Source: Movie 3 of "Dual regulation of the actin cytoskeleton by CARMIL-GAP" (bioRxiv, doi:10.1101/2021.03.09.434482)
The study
CARMIL proteins are scaffolds that regulate Capping Protein, which caps the barbed ends of actin filaments. CARMIL-GAP also contains a GAP domain for Rho-related GTPases. The authors made knockout Dictyostelium cells, re-expressed normal or mutated GFP-tagged versions, and tested behaviours that depend on actin.

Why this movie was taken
It is the unmodified control (wild type, strain AX3) for a set of streaming assays that also covers knockout and complemented knockout cells. Starvation starts a developmental programme in which cells can respond to extracellular cAMP. One panel, greyscale, low magnification; no fluorescent marker is stated for this movie and the imaging mode is not given. The clock at top left runs from 00:00 to 14:00, read as hours:minutes. About 280 frames implies roughly 3 min per frame, whereas the legend says every 10 min for 17 h; this mismatch is unresolved. No scale bar in the frames shown. The genotype comes from the caption and file order, not from a label in the frames.

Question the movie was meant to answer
How does the distribution and arrangement of starved wild-type cells change over time, if at all?

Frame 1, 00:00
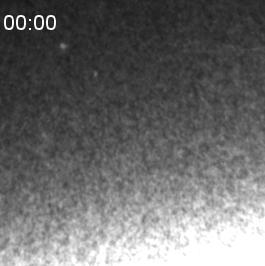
The cells here are starved Dictyostelium amoebae, still spread as a nearly uniform population with no visible aggregation centres or streams. The frame shows only a fine, even mottle in which single cells cannot be made out clearly. The strong brightness gradient is most likely uneven illumination, so it should not be read as a gradient in cell density, and arrangement cannot be judged where the image saturates.

From other work, starvation stops growth and switches on the genes for a cAMP relay. Cells sense extracellular cAMP through the receptor cAR1, make and secrete more through adenylyl cyclase A, then adapt while phosphodiesterases clear the signal. Pulses therefore travel outward as waves, while each cell crawls inward toward the source by building Arp2/3-driven actin at its front. Because cells also release cAMP and adhere to one another, they come to follow each other head to tail in streams.

Capping Protein limits filament growth at barbed ends, and CARMIL-GAP probably tunes that process along with Rho-family signalling. This wild-type control therefore sets the normal timing and pattern for the mutants. A single frame cannot show whether cells are already moving or signalling; it establishes only that they have not yet gathered visibly.

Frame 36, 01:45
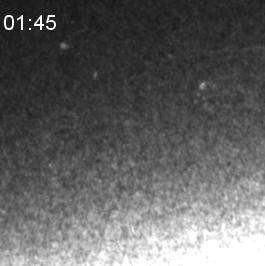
The cells have not gathered yet: after 1 h 45 min the population is still an even, fine mottle with no streams, cleared territories or mounds. The mottle keeps most of its pattern over half an hour and loses it only gradually by 01:45, while a few specks stay put. Image noise would be lost from one 3 min step to the next, so the layer itself is slowly rearranging, probably as crowded amoebae crawl or change shape without a shared direction. Single cells are not resolved.

This quiet phase fits cells still preparing to signal: no large patch of cells brightens and darkens in rhythm yet. In other work, starved Dictyostelium need hours to build up cAR1, adenylyl cyclase A and adhesion proteins before cAMP relay can steer them en masse. Here that is inference, since cAMP is not reported and the clock may not start exactly at starvation.

A small bright cluster is present at 01:45 but absent 3 min earlier, far too abrupt for cells to have gathered there, so it is probably drifting debris and not an aggregation centre. The slight overall dimming need not mean cell loss.

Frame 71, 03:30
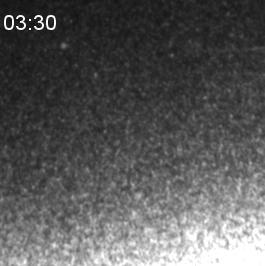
The cells are still spread across the whole field, but they have begun to act in concert. From about 02:30, and strongly from about 02:45, broad patches of the layer brighten and darken together by one or two per cent, while neighbouring patches do the opposite. The rhythm settles to about 6 min, probably after somewhat longer first cycles. The change is too faint to notice in single frames.

Such pulsing is what cAMP relay would produce. In other work, dark-field waves arise as cells elongate and move with each cAMP pulse, changing how they scatter light, with periods of about 8 min at first and shorter later [PMC6478855, PMC3547869]. Uneven lighting cannot easily explain it, because patches oscillate out of step. A 6 min rhythm is only just sampled at 3 min intervals, so the direction of travel cannot be read, and cAMP itself is not reported.

The cell texture meanwhile coarsens gradually, somewhat faster in the second half of the interval, with small bright grains separated by darker gaps. Neighbours may be bunching loosely or changing shape. The grains show no common direction, and no cleared territories, streams or mounds have formed, so synchronous responses come before visible gathering.

The bright cluster of 01:45 is gone 3 min later, when a similar one appears elsewhere for a single frame, as drifting debris would.

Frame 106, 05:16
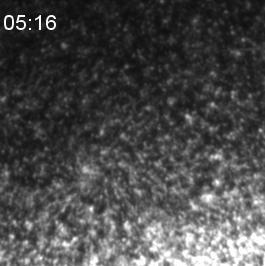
The cells are now beginning to gather: a roughly uniform layer is breaking into small clumps separated by darker, probably thinned gaps, and this coarsening proceeds steadily. A diffuse brighter patch left of the middle emerges around 04:40 and persists, and by 05:16 short streaks beside and below it point roughly toward it, the first local alignment in this movie. It is a candidate aggregation centre. Toward the lower right, separate small clumps also grow and persist, with dark gaps beside them.

The faint collective pulsing of the layer continues throughout at about 6 min, grows until around 04:30 to 04:45, and is by then split into smaller patches. The cells have therefore pulsed together for about two hours before they align. This favours cAMP relay, with neighbours polarizing their actin at each passing pulse and adhering where they meet. In other work, inward migration sets in once the waves become frequent enough, at periods below about 4.5 min [PMC10027319], so a long pulsing phase with little net movement is expected. The direction of the waves is still unresolved here, cAMP is not reported, and adhesion alone could still make some of the small clumps. Continuous streams and mounds are absent.

A focus change is an unlikely cause of the coarsening, because a fixed speck stays similarly sharp while the cell pattern around it changes.

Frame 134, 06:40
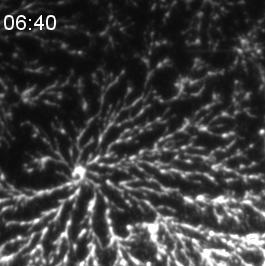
The cells have switched from local clumping to long-range aggregation, and the candidate centre at 05:16 is now confirmed. By 05:31 cells near it lie along radial lines. This order extends outward by 05:58, and between 06:13 and 06:40 the many short files merge into fewer, brighter branching streams while the ground between them empties. The centre condenses into a compact bright aggregate. Alignment thus precedes most of the condensation.

The faint pulses now organize around this centre. Curved bands of altered scattering turn about it, and with the 3 min sampling they can be read either as moving inward every 7 min or outward every 5 min. Outward travel is far more likely, because cAMP waves leave the centre while cells move in. The rhythm would then have quickened from about 6 to about 5 min, as expected in aggregation [PMC10027319, PMC6478855], and the turning bands suggest a spiral wave. This strongly favours relayed cAMP over adhesion alone, although cAMP is not reported.

In other work, adenylyl cyclase A gathers at the rear of streaming cells [PMC5445419], so followers polarize actin toward the cell ahead, and adhesion stabilizes the file. Small density differences probably amplify into streams this way.

Smaller foci at upper left, upper right and below the middle gather their own branches, perhaps as competing centres or stream junctions. Much of the earlier lower-right clumping has been drawn out into streams.

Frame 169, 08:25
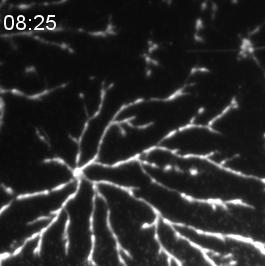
The aggregating cells are consolidating their streams: many thin, parallel files fuse into a few smooth, branching trunks leading to the centre, and the ground between them is nearly emptied. Most merging occurs by about 07:31, then slows to thickening and side-branch retraction. Neighbouring files probably zip together because each follows cAMP from its denser neighbour and cell–cell adhesion holds the contact.

The focus below the middle loses its compact mass and becomes a junction feeding the main centre, so it was not a lasting competitor. The upper-right focus instead condenses into its own clump, and the upper-left cells form a stream leaving the field, suggesting separate territories.

Grouping can still be undone. One short file above and right of the centre rounds up into an isolated compact clump by 07:34, loosens from about 07:40, and by 07:55 to 08:04 has joined the neighbouring stream as a side branch. Another stream right of the centre beads and, between 08:07 and 08:25, breaks into clumps. Contraction or adhesion outpacing resupply from behind could cause such rounding; in other work, secreted counting factor also promotes breakup [PMC6592521]. The central aggregate hardly enlarges, so many cells are still in transit, though it may be growing upward unseen.

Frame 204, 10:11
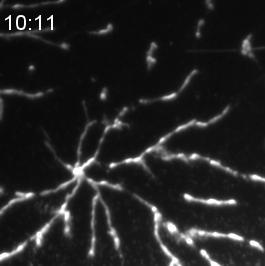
The streaming cells are now breaking their long streams into separate segments instead of delivering everyone to the centre. The link to the detached lower-right segment thins until about 09:20 and is lost by 09:35. Meanwhile the large right-hand trunk parts from the centre, and its gap widens through 10:11. The lower-right trunk also thins and splits late.

The isolated segment's inner end hardly advances while its outer end draws in, so its cells seem to compact locally. Pulling by cells ahead, too few cells in the links, or a weakened inward cAMP signal could open such gaps. Frayed patches also suggest locally loosened adhesion; in other work, counting factor lowers adhesion and raises motility. The central aggregate still shows little growth.

The clumps from the earlier beaded stream proved temporary: they spread by 08:43 and apparently joined the neighbouring stream by about 09:20, so cells can still be rerouted. Fragmentation here means that stream breakup alone would not mark a mutant defect.

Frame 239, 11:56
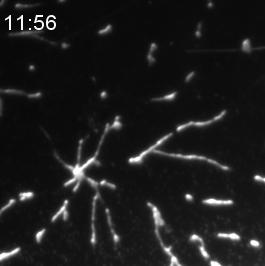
The cells have largely switched from travelling to the centre to compacting locally. Segments shorten from both ends: the right-hand trunk's inner tip retreats from the centre while its fork stays nearly in place, and side branches are absorbed. Cells pulled only toward the main centre would not open gaps this way, so each segment probably contracts through adhesion and myosin II, perhaps under a local cAMP signal.

Breakup spreads to the arms on the left, one after another. The left arm parts in mid-course by about 10:17, the outer end of the lower-left arm breaks away around 10:41, and the rest of that arm separates from the centre at about 11:05 and splits by 11:41. The upper branch of the right-hand trunk parts by 11:56. The central aggregate still does not visibly grow.

Some cells do change groups. A clump shed from the trunk's inner tip by 10:29 loosens and apparently reaches the central arms by about 11:02. At lower right, cells gather into a frayed mass by 10:29, send out thin links, then tighten into a hook. Such loosening suggests adhesion remains reversible. No slugs or fruiting bodies are recognizable.

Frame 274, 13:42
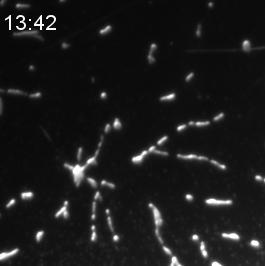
The cells are now subdividing what remains of their streams into many small groups, which pull together almost in place. Thin streams bead and then part: the lower branch of the right-hand trunk opens a gap by about 12:20, the trunk itself by about 12:50 and its upper branch by 13:05, and the lower arms keep splitting through 13:42. Thicker segments at lower right mainly shorten from both ends. The outer ends of the broken streams shift little, so cells are drawing toward near neighbours, probably through cell–cell adhesion and myosin II contraction, where a thin file has too few cells to bridge the gaps. Local cAMP sources in each group could contribute.

Unlike the temporary beads around 08:25, these gaps persist, suggesting that long-range guidance has weakened or that cells have settled into local groups.

The central aggregate changes shape more than size. Its two short lower arms draw in and fuse into a wedge on its lower side between 12:14 and 13:42, but its area does not measurably increase, and its lower-right and upper spokes separate. It therefore takes in only nearby cells, unless it is growing upward unseen. No slugs or fruiting bodies are recognizable.

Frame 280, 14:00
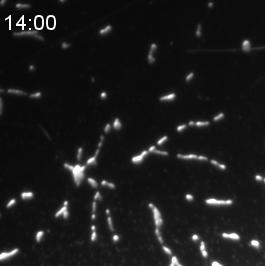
The cell groups are now nearly stationary: over these 18 minutes the aggregate, the broken streams and the isolated clumps keep almost the same positions and outlines. The only changes are slight continuations of local compaction. The gap in the lower branch of the right-hand trunk opens a little, and the link between the central aggregate and its upper-right arm seems to thin. No group travels toward the centre, which supports the earlier view that long-range guidance has weakened or that adhesion now holds cells in local groups. Cells could still be moving within groups, unresolved here.

Over the whole movie, then, these wild-type cells go from an even layer to radial files by about 05:31 and branching streams by 06:40, then break into many separate groups, with only part of the population reaching the centre. No slugs or fruiting bodies are recognizable by 14:00, so later development is not tested here.

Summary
Starved Dictyostelium amoebae gather by coupling signalling to movement. In other work, cells relay cAMP pulses, extend actin-rich fronts toward the source and adhere head to tail, so small density differences grow into streams. cAMP, actin and adhesion are not reported here, but the pulsing that relay produces leaves a faint trace.

The cells stay an even, slowly rearranging layer through 01:45. From about 02:30 to 02:45 broad patches brighten and darken in a rhythm of about 6 min, while the texture gradually coarsens. Small clumps and a candidate centre are present by 05:16, and radial files from 05:31, with faint bands that most likely travel outward and turn around that centre. By 06:40 the files have merged into branching streams around a compact aggregate, and by 08:25 into a few trunks with nearly empty ground between them.

Delivery then fails. Trunks part from the centre from about 09:30, segments shorten from both ends by 11:56, and thin files bead and split through 13:42. Adhesion and myosin II contraction probably drive this local compaction. By 14:00 many nearly stationary groups lie along the former stream paths, with only part of the population in the central aggregate.

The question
Yes, the distribution changes strongly, and the movie shows this clearly at population level. Wild-type cells are evenly spread at 00:00 and only slightly coarser at 03:30. They form a branching network converging on one main centre by 08:25, fragmented streams at 11:56 and many separate groups at 14:00. In another wild-type strain, aggregates by 8 h and stream breaking from 10 h were likewise reported [PMC6592521].

The causes are answered partly. The pulsing and the radial order together strongly favour cAMP relay, but 3 min sampling barely resolves the rhythm and single cells are not resolved. One field cannot show how variable the timing or breakup is. The legend's 10 min interval conflicts with the clock, although a rhythm of about 6 min on that clock is what other work would predict. In the knockout movie of this set, similar pulsing starts only near 06:30 and no streams form by about 17 h. CARMIL-GAP may therefore affect when relay begins as well as how cells respond, but this compares one movie of each.

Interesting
First, the cells pulse together for more than two hours before they align. In other work, faster waves trigger migration [PMC10027319]. I am confident of the pulsing, less so of the outward, spiral-like travel and of the quickening to about 5 min. Imaging every 20 s with a cAMP sensor, in wild type and knockout, would test it.

Second, broken trunks retreat from the centre, as the right-hand trunk's inner tip does between 10:11 and 11:56. Contraction within the segment may outcompete inward guidance. The retreat is clear; its cause is uncertain. Imaging myosin II, and inhibiting it, would test this.

Third, early clumps come apart again, at 07:34 and at 08:25, and apparently rejoin neighbouring streams, whereas later gaps persist. Cells may pass from reversible to committed grouping, perhaps depending on stream width or counting factor, since thin files bead while thicker segments mainly shorten (12:14–13:42). This is tentative. Tracking sparsely labelled cells, measuring bead spacing against width, or adding cAMP pulses late could test whether they still respond.

